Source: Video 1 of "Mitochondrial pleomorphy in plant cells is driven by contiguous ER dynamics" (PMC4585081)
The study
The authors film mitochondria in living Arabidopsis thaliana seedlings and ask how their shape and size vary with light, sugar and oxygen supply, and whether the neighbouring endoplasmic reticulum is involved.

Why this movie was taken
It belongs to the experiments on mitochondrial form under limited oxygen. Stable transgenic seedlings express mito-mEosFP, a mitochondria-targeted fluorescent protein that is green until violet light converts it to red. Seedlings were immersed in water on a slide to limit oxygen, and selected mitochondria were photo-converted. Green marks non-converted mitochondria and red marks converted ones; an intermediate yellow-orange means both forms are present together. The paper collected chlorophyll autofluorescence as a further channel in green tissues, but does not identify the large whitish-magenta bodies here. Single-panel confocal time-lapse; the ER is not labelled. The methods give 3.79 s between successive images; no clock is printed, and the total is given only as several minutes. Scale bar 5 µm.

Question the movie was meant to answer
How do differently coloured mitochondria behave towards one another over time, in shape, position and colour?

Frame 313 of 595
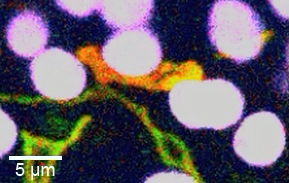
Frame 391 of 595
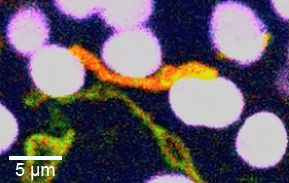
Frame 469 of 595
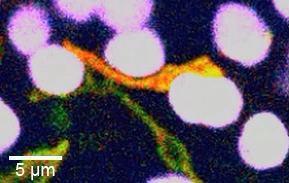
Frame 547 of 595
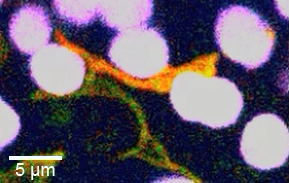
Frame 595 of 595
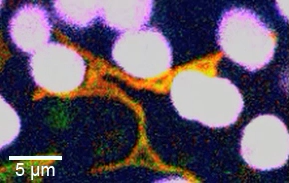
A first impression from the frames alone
Long contact followed by sudden matrix mixing: fusion seems gated after docking. Seen: by about 469 the bend lies against or overlaps the converted strand but stays mostly non-converted. Between 547 and 561 the bend becomes strongly converted, and the tubule's left end and distant arms follow by 578 to 595. At 3.79 s per six file frames, contact without clear exchange lasted about 50 s. Established: mEosFP conversion is irreversible and does not pass between proteins, so the spread reports matrix transfer. Inference: docking, outer-membrane fusion and inner-membrane fusion may be separate slow steps in these plant mitochondria, with the delay reflecting a late step such as inner-membrane fusion at low oxygen. Overlap in depth during the early period is the main alternative.

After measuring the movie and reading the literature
Touching mitochondria stay unmixed, then mix abruptly
In one pair of mitochondria in one film of a submerged plant, the two lay so close that the microscope could not separate them for about 40-50 seconds without detectable sharing of contents, then mixed within about two images (under 10 s); the film cannot show whether they were truly docked during that wait or which membrane step held them up.

What cannot be tested comes first. This is one fusion of one pair in one movie, with only the matrix labelled, in a single plane, and with no aerated comparison. Docking, the separate membrane steps and an effect of oxygen are therefore untested.

A photo-converted (orange) strand and a non-converted (green) tubule lie among chloroplasts in a submerged Arabidopsis seedling. The first reader saw them touch from about frame 469, stay unmixed, and mix suddenly at 547-561.

That sequence is real. The movie holds about 100 images, each shown for six file frames. The red share of signal in the tubule's bend stayed flat at 0.48 from 469 to 546, then rose to 0.65, nearly all within two images around frame 555. A leak smaller than about 18% of that step would have been missed. Arm and left end followed within a few images. Red rose 1.8-2.8-fold there while green barely changed, so the tubule did not just come into focus; the far-arm window, where both colours rose, is not clean. An unconnected mitochondrion shows no step but shares the slow colour drift of the film, so that drift is not a leak.

The contact is less certain. A lobe of the bend grew beside the left chloroplast and the dark gap above it filled, reaching 0.78 at 474-486 and 0.86-0.96 from 492, against 0.96-1.00 once fusion was proven. That gives 38-53 s of unresolved gap. A blur model still allows 0.1-0.2 µm, and depth is unknown.

The pair had been close since about 258. One neighbouring site read 0.92, then mostly 0.65-0.88, and reopened without mixing. My first draft called this parting; a wider scan shows instead that the closest point slid sideways while the pair stayed close. The earlier site was mostly less close than the final one, which weakens it as a counter-example to docking.

So the wait may be near-contact below resolution (about 60%) or true docking followed by a slow late step (about 30%). The other movies opened carry one mitochondrial colour and cannot decide.

The paper shows this fusion in Figure 2H, describes interactions over several minutes, and says that in more than 20 events the time taken was very variable. Attachment before fusion, and contiguous mitochondria with separate matrices, are already described in yeast and mammals. What is left is one timed, abrupt mixing step in a plant cell.

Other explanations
1. True docking, then a slow late step such as inner-membrane fusion (the reader's idea): about 30%. For: nearly filled gap and no detected leak for 38-53 s at the exact site that fused, then a step of no more than two images. Against or missing: matrix label only, single plane, no aerated comparison, one event; outer- and inner-membrane steps cannot be told apart.

2. Depth overlap until just before the step: part of the best account. Not excluded (no z data). Explains the wait, not the step.

3. Colour change is refocusing, overlap or display: under 3%. Red rose 1.8-2.8x, green 1.0-1.2x in bend, arm and left end. Against me: the far-arm window rose in both colours, as that arm changed shape.

4. Slow leak through a narrow pore from 469: about 5%. Slope zero within error, but only leaks above about 18% of the step are excluded. The long drift is matched by an unconnected mitochondrion.

5. Conversion by the imaging laser: about 1%. It would not step in one connected body and spread.

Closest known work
Nearest: PMC4585081 (source; passages opened). Same event, reported qualitatively with 'very variable' time to fusion. Left as new: the timed trace of one event (unresolved gap 38-53 s, step of no more than two images).

PMC3981180 (passages opened): contiguous mammalian mitochondria share membrane potential without mixing matrix protein, attributed to OPA1-dependent pores. Same: adjacent yet matrix-separate. Differs: mammalian cells, pH and potential probes, no timed mixing in plants.

PMC4929004 (passages opened): isolated yeast mitochondria pass through tethered and docked states (about 2-7 nm apart) before outer-membrane fusion. Same: attachment before fusion. Differs: cryo-tomography in vitro, at distances far below this movie's resolution.

PMC3359327 (passages opened): HeLa/MEF fusion and fission patterns; cites rapid, sequential, separable outer and inner membrane mergers.

PMC13123921 (passages opened): Arabidopsis PMF1/2 promote fusion, mEOS mixing scored over 10 min; cites work in which Miro1 at fusion sites prolongs contact. No contact-to-mixing delay in the passages read.

PMC7125145 (abstract and one passage): Miro2 and plant mitochondrial fusion. PMC7299343 (abstract only): Opa1 docking, hemifusion and pore opening in vitro. PMC5761811 and PMC2782089 not in the open collection.

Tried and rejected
- My first draft said the pair touched at a neighbouring site, then parted unmixed. A scan over seven windows showed that the site reopened but the closest approach slid sideways, never below 0.71 overall; claim narrowed.
- Dividing the valley by lobe brightness gave 0.55-0.65 after proven fusion, because the lobe had brightened and the strand dimmed; it failed its positive control and was replaced by the dimmer peak (0.96-1.00 after fusion).
- A strand bulge just before mixing: weak when measured.
- A 'widest path' score was too noisy to date contact.
- Slow ratio rise as pre-fusion leakage: an unconnected mitochondrion drifts equally.
- Red loss from the strand as mass balance: change only 0.96-1.01x, and up to 33-41% of strand pixels red-saturated.
- A diffusion coefficient: not attempted, too few images.
- Movies 3 and 5 as replicates: one mitochondrial colour.

